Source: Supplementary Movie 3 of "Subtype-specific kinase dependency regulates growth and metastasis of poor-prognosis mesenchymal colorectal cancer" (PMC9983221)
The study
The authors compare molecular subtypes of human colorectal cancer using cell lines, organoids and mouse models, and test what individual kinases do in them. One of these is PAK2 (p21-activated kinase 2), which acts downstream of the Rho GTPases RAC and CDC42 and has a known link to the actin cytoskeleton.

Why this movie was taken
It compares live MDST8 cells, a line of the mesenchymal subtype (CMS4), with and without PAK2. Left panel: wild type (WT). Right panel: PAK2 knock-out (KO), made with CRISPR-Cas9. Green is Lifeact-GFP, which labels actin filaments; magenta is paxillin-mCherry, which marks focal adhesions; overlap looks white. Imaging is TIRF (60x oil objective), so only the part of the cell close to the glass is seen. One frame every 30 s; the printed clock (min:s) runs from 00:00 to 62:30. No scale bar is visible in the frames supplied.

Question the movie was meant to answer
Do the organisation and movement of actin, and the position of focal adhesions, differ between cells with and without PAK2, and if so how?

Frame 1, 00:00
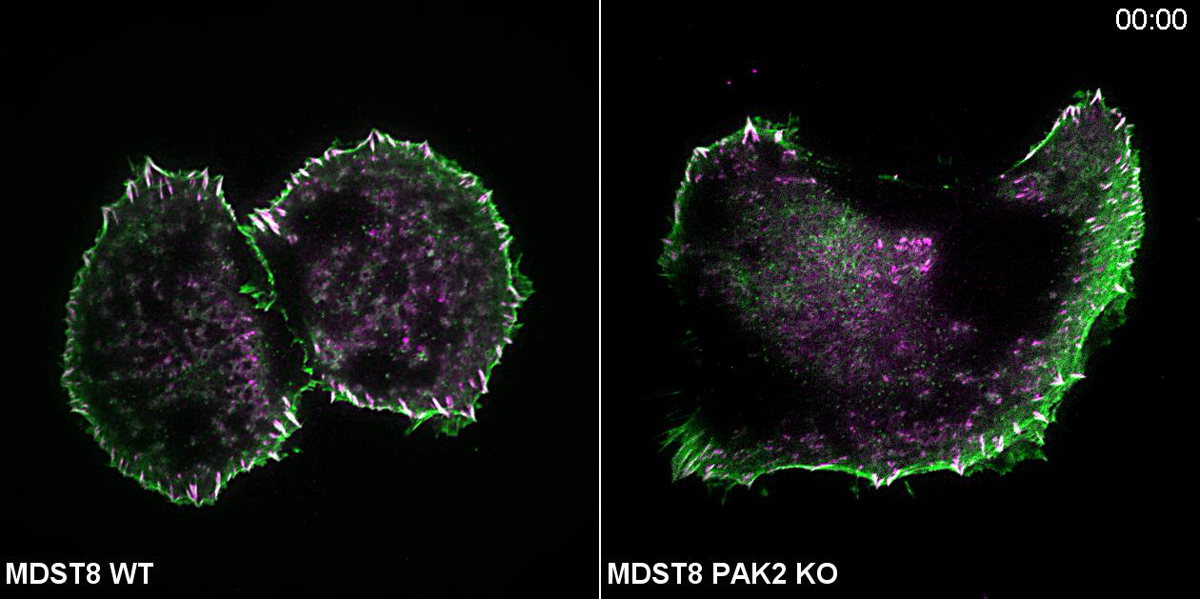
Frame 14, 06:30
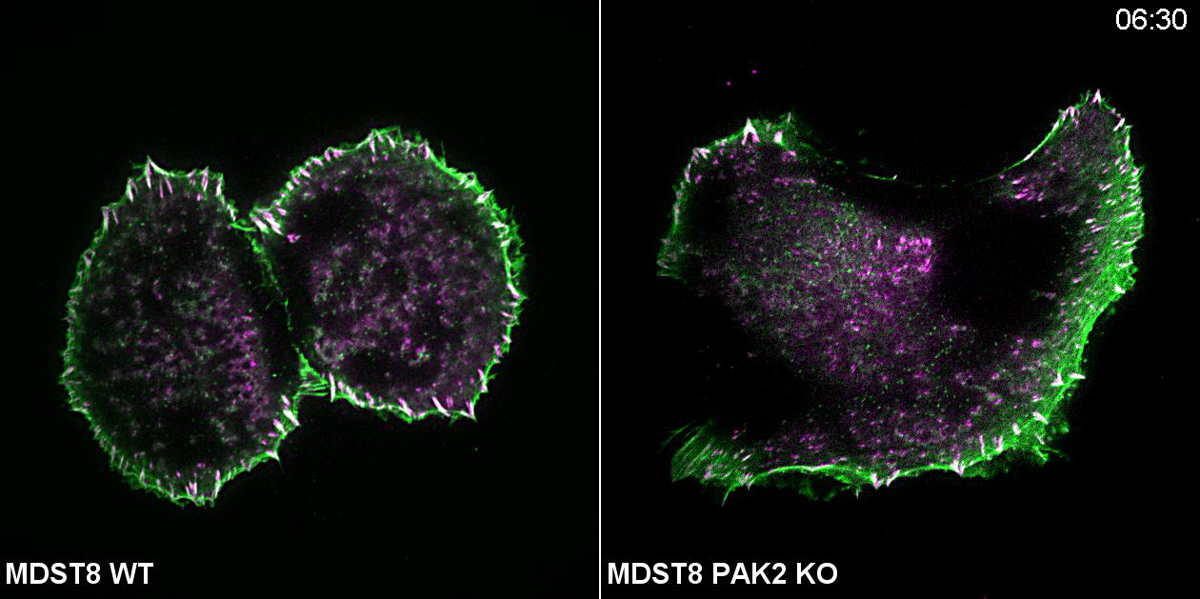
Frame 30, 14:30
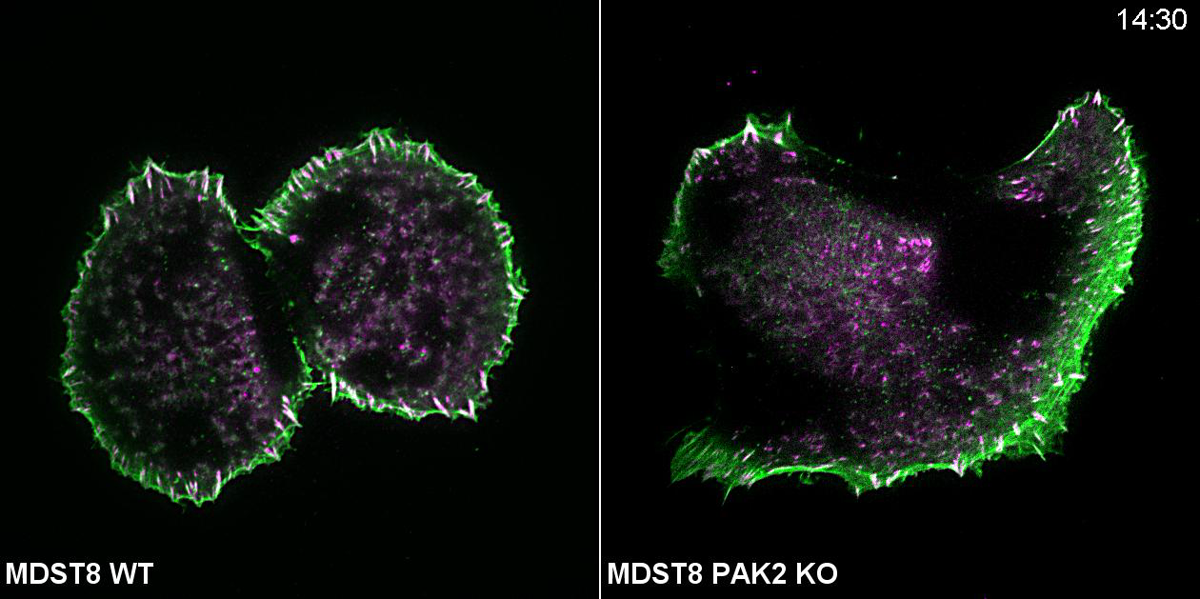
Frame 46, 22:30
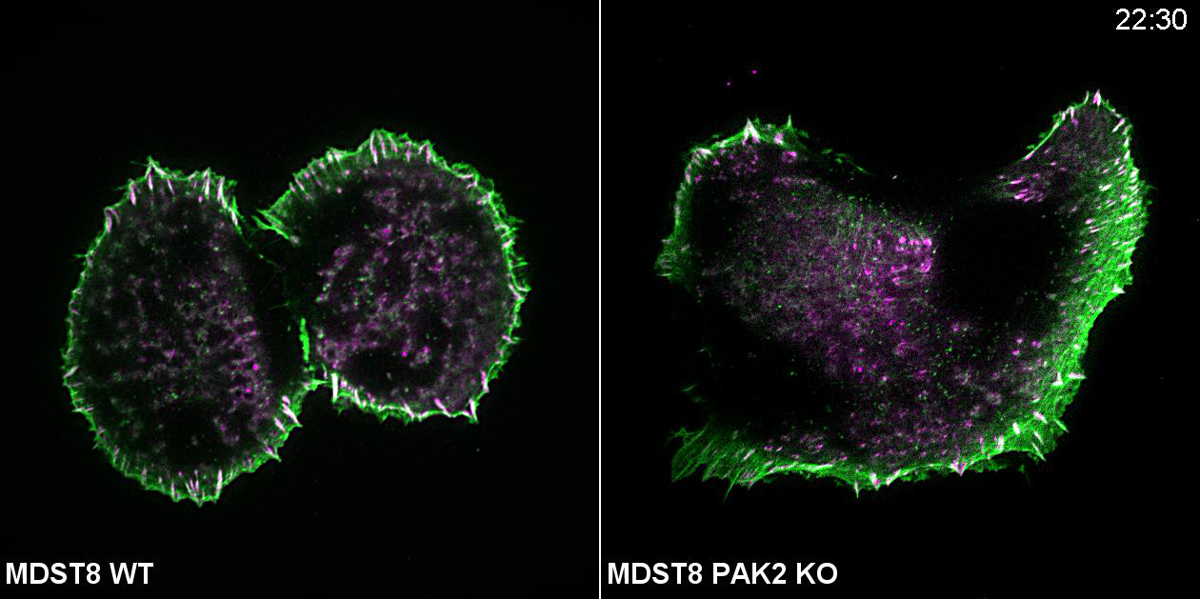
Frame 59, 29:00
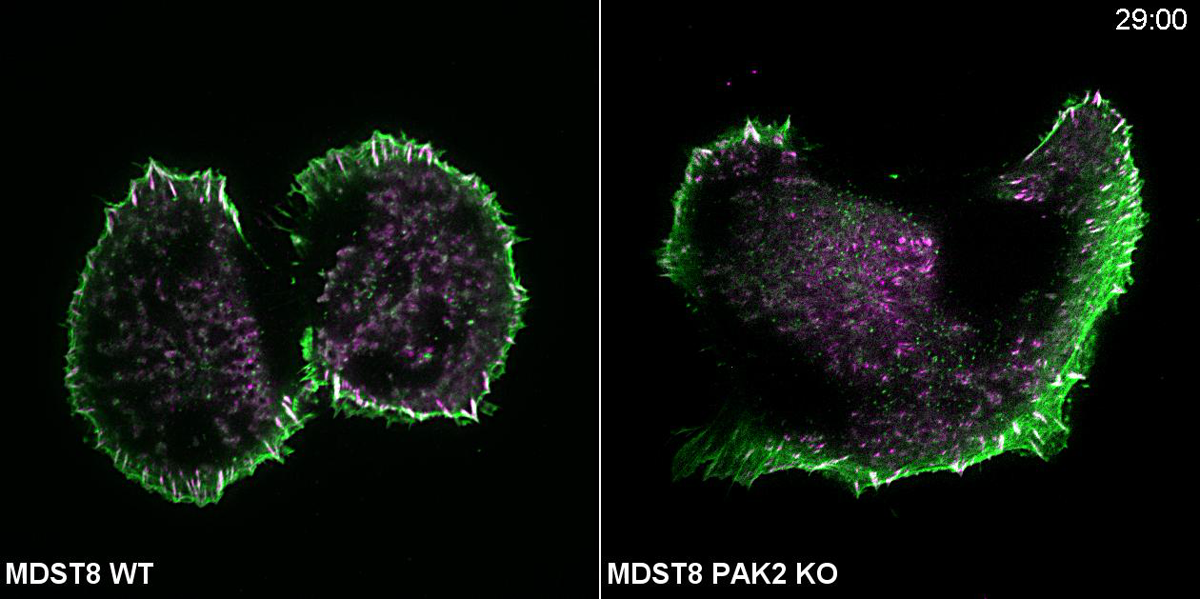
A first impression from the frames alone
Strong adhesions and dense actin extend deep behind the edge in the knock-out. Seen: WT adhesions form mostly a single radial rim on thin actin, whereas the KO has many elongated, roughly parallel adhesions at several depths within a broad actin band, and this lasts the whole movie. Established: PAK family kinases act on adhesion and actin turnover downstream of RAC/CDC42. Inference: PAK2 may limit how far inward adhesions survive, or old adhesions may persist while new ones form ahead. Cell spreading, shape and lack of a neighbour are confounders.

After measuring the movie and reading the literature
Adhesions sit deeper behind knock-out cell edge
In one colorectal cancer cell lacking the kinase PAK2, three of five stretches of edge had sticking points further inside the cell and a wider actin band than most edges of two normal cells, but two stretches looked normal, one normal edge became similar during the hour, and the paper already reports the main difference.

Wild-type MDST8 cells anchor mostly through one ring of adhesions at the rim. The PAK2 knock-out cell in this movie has, along its convex side, a broad actin band with adhesions at several depths. Whether losing PAK2 causes this is untested: that needs area-matched cells, a second clone and PAK2 put back, none of which the movies contain.

What is seen. I measured how far elongated paxillin objects lie from the outer edge. In three of five sectors of the one knock-out cell, 32%, 60% and 52% lie more than 20 pixels inside; in four of five sectors of the two wild-type cells, 0-12% do. This separation holds at three thresholds. The actin band there is wider (38-54 against 14-30 pixels). Saturation and drift do not explain it.

What speaks against a cell-wide rule. The knock-out's tip and left lobe are as shallow as wild type (0-1%). The top edge of one wild-type cell rises from 2% to 63% deep adhesions, above the knock-out's right flank, as its thin rim becomes a wide actin zone. The deep pattern is therefore a regional state that a wild-type edge can enter.

It repeats in the only other independent pair, HuTu-80: 73% deep in one knock-out cell, 9% in one wild-type cell. The other four movies are crops or splits of the same cells. In both pairs the knock-out cell is much larger, so spreading cannot be separated from PAK2.

Mechanism is open. Deep adhesions barely move, which argues against inward sliding, and the edge advances little. Tracks tend to last longer in the knock-out than in wild type, at the rim and deep, which would fit slower turnover; but deep tracks do not outlast rim tracks within the knock-out, many are censored, and the longest-lived rims are the shallow ones. I favour a wide, slow lamella made commoner by PAK2 loss, in line with the paper's raised phospho-cofilin. That is inference.

The source paper already reports the core: adhesions at the very edge in wild type, actin protruding well beyond them in the knock-out. Fig. 4D,E shows this cell and Supplementary Fig. S3C its split channels. The nearest other paper opened, PMC6868145, places PAK2 in adhesions but gave no depth measurement in what I read. New here are only the sector numbers and the exceptions.

Verdict: partly confirmed, core already in the source paper, low interest.

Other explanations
1. Spreading, shape, contact or cell choice (30%). For: the single KO cell covers 124-135 thousand px against 110-123 thousand for two WT cells together; the HuTu-80 KO cell is also larger, 155,504 v 93,412 px; the WT top edge changes with no change of genotype while contact with its neighbour opens. Against: both pairs go the same way, although a larger area may itself be the PAK2 effect.
2. Slower adhesion turnover in KO, the reader's persistence idea (25%, not exclusive of the others). For: rim tracks last longer in KO in 4 of 5 sectors (medians 14.0, 57.5 with n=2, 52.0, 20.5 min; bottom 8.5) than in WT (6.0-11.5), and deep tracks last 6.8-9.0 min on the KO convex side (tip 21.5, left lobe 7.0) against 3.0-6.0 in WT. Against: within the KO, deep tracks do not outlast rim tracks, the longest-lived rims (tip, left lobe) are the shallow sectors, and 63-min tracks occur in both genotypes. Up to 90-100% of KO rim tracks are censored, and WT tracks are few (0-12 deep per sector).
3. Adhesions left behind as the edge advances (15% as main cause; plausible locally at the lower right, where spikes appear outside fixed adhesions). Against: small net advance, and deep tracks are first detected at median 39-44 px. Caveat: the tracker used T=60 with no length filter, so it includes interior spots, and flicker restarts tracks.
4. Artefact of display, bleed-through or segmentation (5%). Split-channel paxillin shows the deep adhesions and three thresholds agree for those sectors.
5. Effect of one clone: TIRF uses KO-1 only; not excluded.

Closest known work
Nearest: PMC9983221 (source; opened, passages read): same cells and the same core claim, that adhesions sit at the very edge in WT and behind protruding actin in KO. Left as new: only sector-wise depth numbers and the regional exceptions.
PMC6868145 (opened, passages read): PAK2 is enriched in focal adhesions and its depletion slows attachment; it summarises earlier siRNA work in which PAK2 took part in forming new adhesions and suppressed RhoA. No adhesion depth in the passages read.
PMC11676821 (review; opened, passages read): PAK2 phosphorylates paxillin (Ser272/274) and LIMK; background only.
PMC3410878 (opened, searched): cites Delorme 2007 and Delorme-Walker 2011 on PAK1, cofilin, lamella and adhesion; those two were not found or opened, so they are leads.
PMC6686007 (opening of abstract only): paxillin S273 with PAK1 and betaPIX, small dynamic adhesions; different kinase.
PMC12718634 (opening of abstract only): CYRI-B loss gives enlarged mature adhesions; different gene.
PMC2535565 (opening of abstract only): adhesions and the lamellipodium-lamellum boundary; general basis.

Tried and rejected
The first pooled comparison (deep fraction 0.37 KO v 0.12 WT at T=80) let the dark interior of the KO cell count as an edge; replaced by an outer mask and by sectors. At T=60 without a length filter some interior spots were counted, so length and threshold were tightened. Green half-width failed in several sectors and was not used there. Tracking showed no inward sliding and no longer life of deep than rim adhesions within the KO; it did show a trend to longer tracks in KO than WT, too censored and too few to settle. Ten literature searches returned no paper measuring adhesion depth after PAK2 loss; the search covers titles and abstracts of open papers only.

